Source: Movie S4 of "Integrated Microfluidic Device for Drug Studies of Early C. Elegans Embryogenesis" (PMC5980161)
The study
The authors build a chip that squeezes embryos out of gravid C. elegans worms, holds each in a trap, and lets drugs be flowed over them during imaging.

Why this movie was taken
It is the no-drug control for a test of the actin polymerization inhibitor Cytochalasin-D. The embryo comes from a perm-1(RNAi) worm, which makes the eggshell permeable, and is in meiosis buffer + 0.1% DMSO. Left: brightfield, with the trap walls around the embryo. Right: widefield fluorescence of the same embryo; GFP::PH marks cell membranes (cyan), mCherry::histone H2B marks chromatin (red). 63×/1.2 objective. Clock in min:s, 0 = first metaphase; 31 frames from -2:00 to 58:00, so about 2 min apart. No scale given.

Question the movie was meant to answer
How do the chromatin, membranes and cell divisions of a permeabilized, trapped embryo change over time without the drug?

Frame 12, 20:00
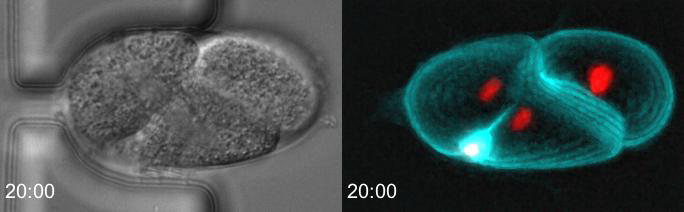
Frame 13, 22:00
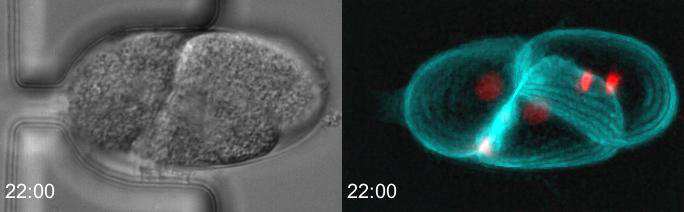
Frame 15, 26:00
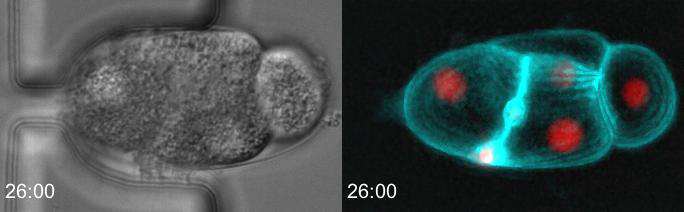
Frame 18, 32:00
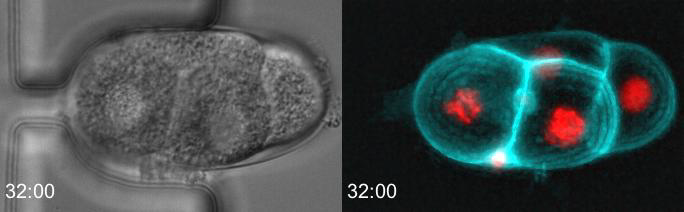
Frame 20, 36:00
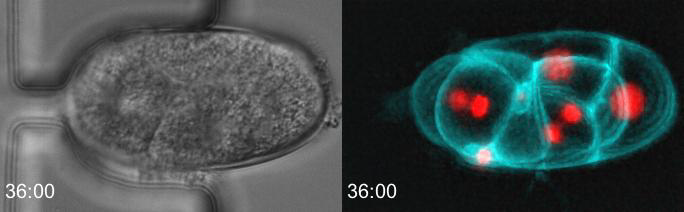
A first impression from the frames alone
A probable second polar body enters with the AB furrow, then keeps moving inward after the furrow has closed. Seen: at 20:00 all polar body material sits at the mouth of AB's one-sided furrow. At 22:00 a small body with weak H2B lies partway along the new boundary. From 22:00 to 36:00 its distance from the surface H2B body roughly doubles, while the boundary looks similar in length from 26:00 to 32:00, so it seems to move along the contact rather than be carried by contact growth. Established: AB blastomeres normally engulf the second polar body about 5 min into the four-cell stage (PMC11581207). Inference: furrow ingression may have delivered it between the cells early, before or instead of ordinary uptake, with membrane flow, midbody attachment or early engulfment moving it afterwards. Loss of the permeability barrier could make this easier.

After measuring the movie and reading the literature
Small polar body caught between dividing worm cells
In one worm embryo, a small body that is probably the second polar body (a leftover of egg division) appears inside the boundary just formed by the front cell's division and then lies deeper along it, most likely on the way to its ordinary fate of being eaten by a neighbouring cell.

What cannot be decided comes first. The movie has 2 min frames and maximum projections, no phagosome or midbody marker, and no untreated control. So how the body got in, whether it truly moved in 3D and whether perm-1(RNAi) matters are untested. Everything below rests on one body in one embryo.

Each worm oocyte discards two polar bodies. The second normally lies inside the permeability barrier, moves freely and is eaten by an AB daughter about five minutes into the four-cell stage.

The observation holds. A body with H2B and a membrane shell lies on the ABa-ABp boundary in 8 of 8 frames from 22:00 to 36:00. Its red signal is 71-125; matched-cyan pixels elsewhere have medians of 14-18 and never exceed 37. From 8:00 to 18:00 a large and a small H2B spot sit at the anterior pole; at 20:00 there is one unresolved mass at the furrow mouth; from 22:00 there is one large surface spot plus the inner one. That favours the second polar body over a midbody or AB chromatin. Against it, the inner spot is dimmer than the small polar body was, and the surface spot is saturated with irregular edges until 28:00, so a hidden small body is not excluded.

Distance to the surface body goes from 36.6 to 70.7 px. The claim of movement from 22:00 is too strong: fractional position shows no net gain at 24:00-28:00 and goes backward at 24:00-26:00. From 26:00 to 34:00 the distance to the inner vertex falls from 53.5 to 28.7 px with the contact at 81-88 px. The EMS-ABp contact visibly reorients meanwhile, so tilting could explain much of this. The H2B centre leaves the boundary ridge from 28:00, but the offset changes sign by 34:00, so engulfment is inferred.

The setting is ordinary. AB's furrow normally ingresses from the outside until it meets EMS, sweeping the midzone inward. A mobile polar body at its mouth could be trapped the same way. In the drug movie a surface polar body also ends up on the AB daughter boundary when AB finally divides, so boundary association is 2 of 2, but an inner body cannot be tested there.

Fig. 4b prints the inner body unlabelled, and its legend only says that the starred polar body is highly mobile. The nearest paper opened, PMC11581207, reports the normal uptake and mentions cases before three cells. What remains new is one suggestive example of the furrow as the route in. The key 2018 paper was not read, so even this may be known.

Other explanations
1. Projection effect of rolling or tilting (about 45% as main cause of the 26:00-34:00 displacement). For: maximum projections; the striped EMS-ABp contact narrows to a line between 24:00 and 32:00; the surface reference also moves. Against: the marked ABa-ABp contact stays thin and 81-88 px long; the ABa nucleus moves the opposite way, y 78 to 103, though nuclei migrate on their own. Not resolved.
2. AB midbody remnant (7%). For: on the AB daughter boundary and heading toward EMS, as AB midbodies do. Against: H2B well above matched controls; shell 21-25 px wide.
3. AB chromatin or micronucleus (6%). For: a small H2B fragment beside the AB nucleus at 10:00-16:00. Against: GFP::PH shell, and the small polar body would then have to be hidden.
4. Ordinary phagocytosis with no role for the furrow (25%). For: normal fate. Against: already well inside the boundary at 22:00, before P1 had finished dividing.
5. Loss of the permeability barrier as cause (10%). For: perm-1(RNAi). Against: the second polar body is normally inside the barrier and mobile. No untreated control.

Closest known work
Nearest paper opened: PMC11581207 (passages). Same two markers; AB blastomeres engulf the second polar body 5±2 min after the four-cell stage; polar bodies internalized before the three-cell stage were excluded, so earlier uptake is known to occur. What is left as new: a single sequence suggesting that the body is caught in the AB furrow first; that route is not described in the passages read.
PMC6677802 (opened, passages): first polar body trapped in eggshell, second phagocytosed by an anterior cell. Same fate.
PMC10082395 (opened, passages): uptake normally by the early four-cell stage.
PMC5603424 (opened, passages): second polar body inside the barrier and highly mobile.
PMC6983721 (opened, passages): AB furrow asymmetry 21.6; midzone swept to EMS. Same geometry, different cargo.
PMC5087666 (opened, passages): midbody phagocytosis.
PMC3173474 (opened, passages): over-strong perm-1(RNAi) causes resorption of the second polar body; not seen here.
Fazeli 2018 Cell Reports, the key polar body paper, was not found in the searches and not read; it may already show polar bodies between AB daughters.

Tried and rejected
Bleed-through as the red signal: rejected by matched-cyan controls. Stage drift and repeated frames: rejected. Whole-embryo peak finding: swamped by membrane texture, not used. Ridge offset as proof of engulfment by a named cell: rejected, sign changes. Surface body as a fixed reference: weak, so the vertex was added, with hand-set marks. S5 as a negative control for the inner body: withdrawn, because its polar bodies cannot be resolved. My earlier statement that the two-spot count settles identity: narrowed, because the large spot is saturated and irregular. Searches for a polar body carried in by a furrow: no match.

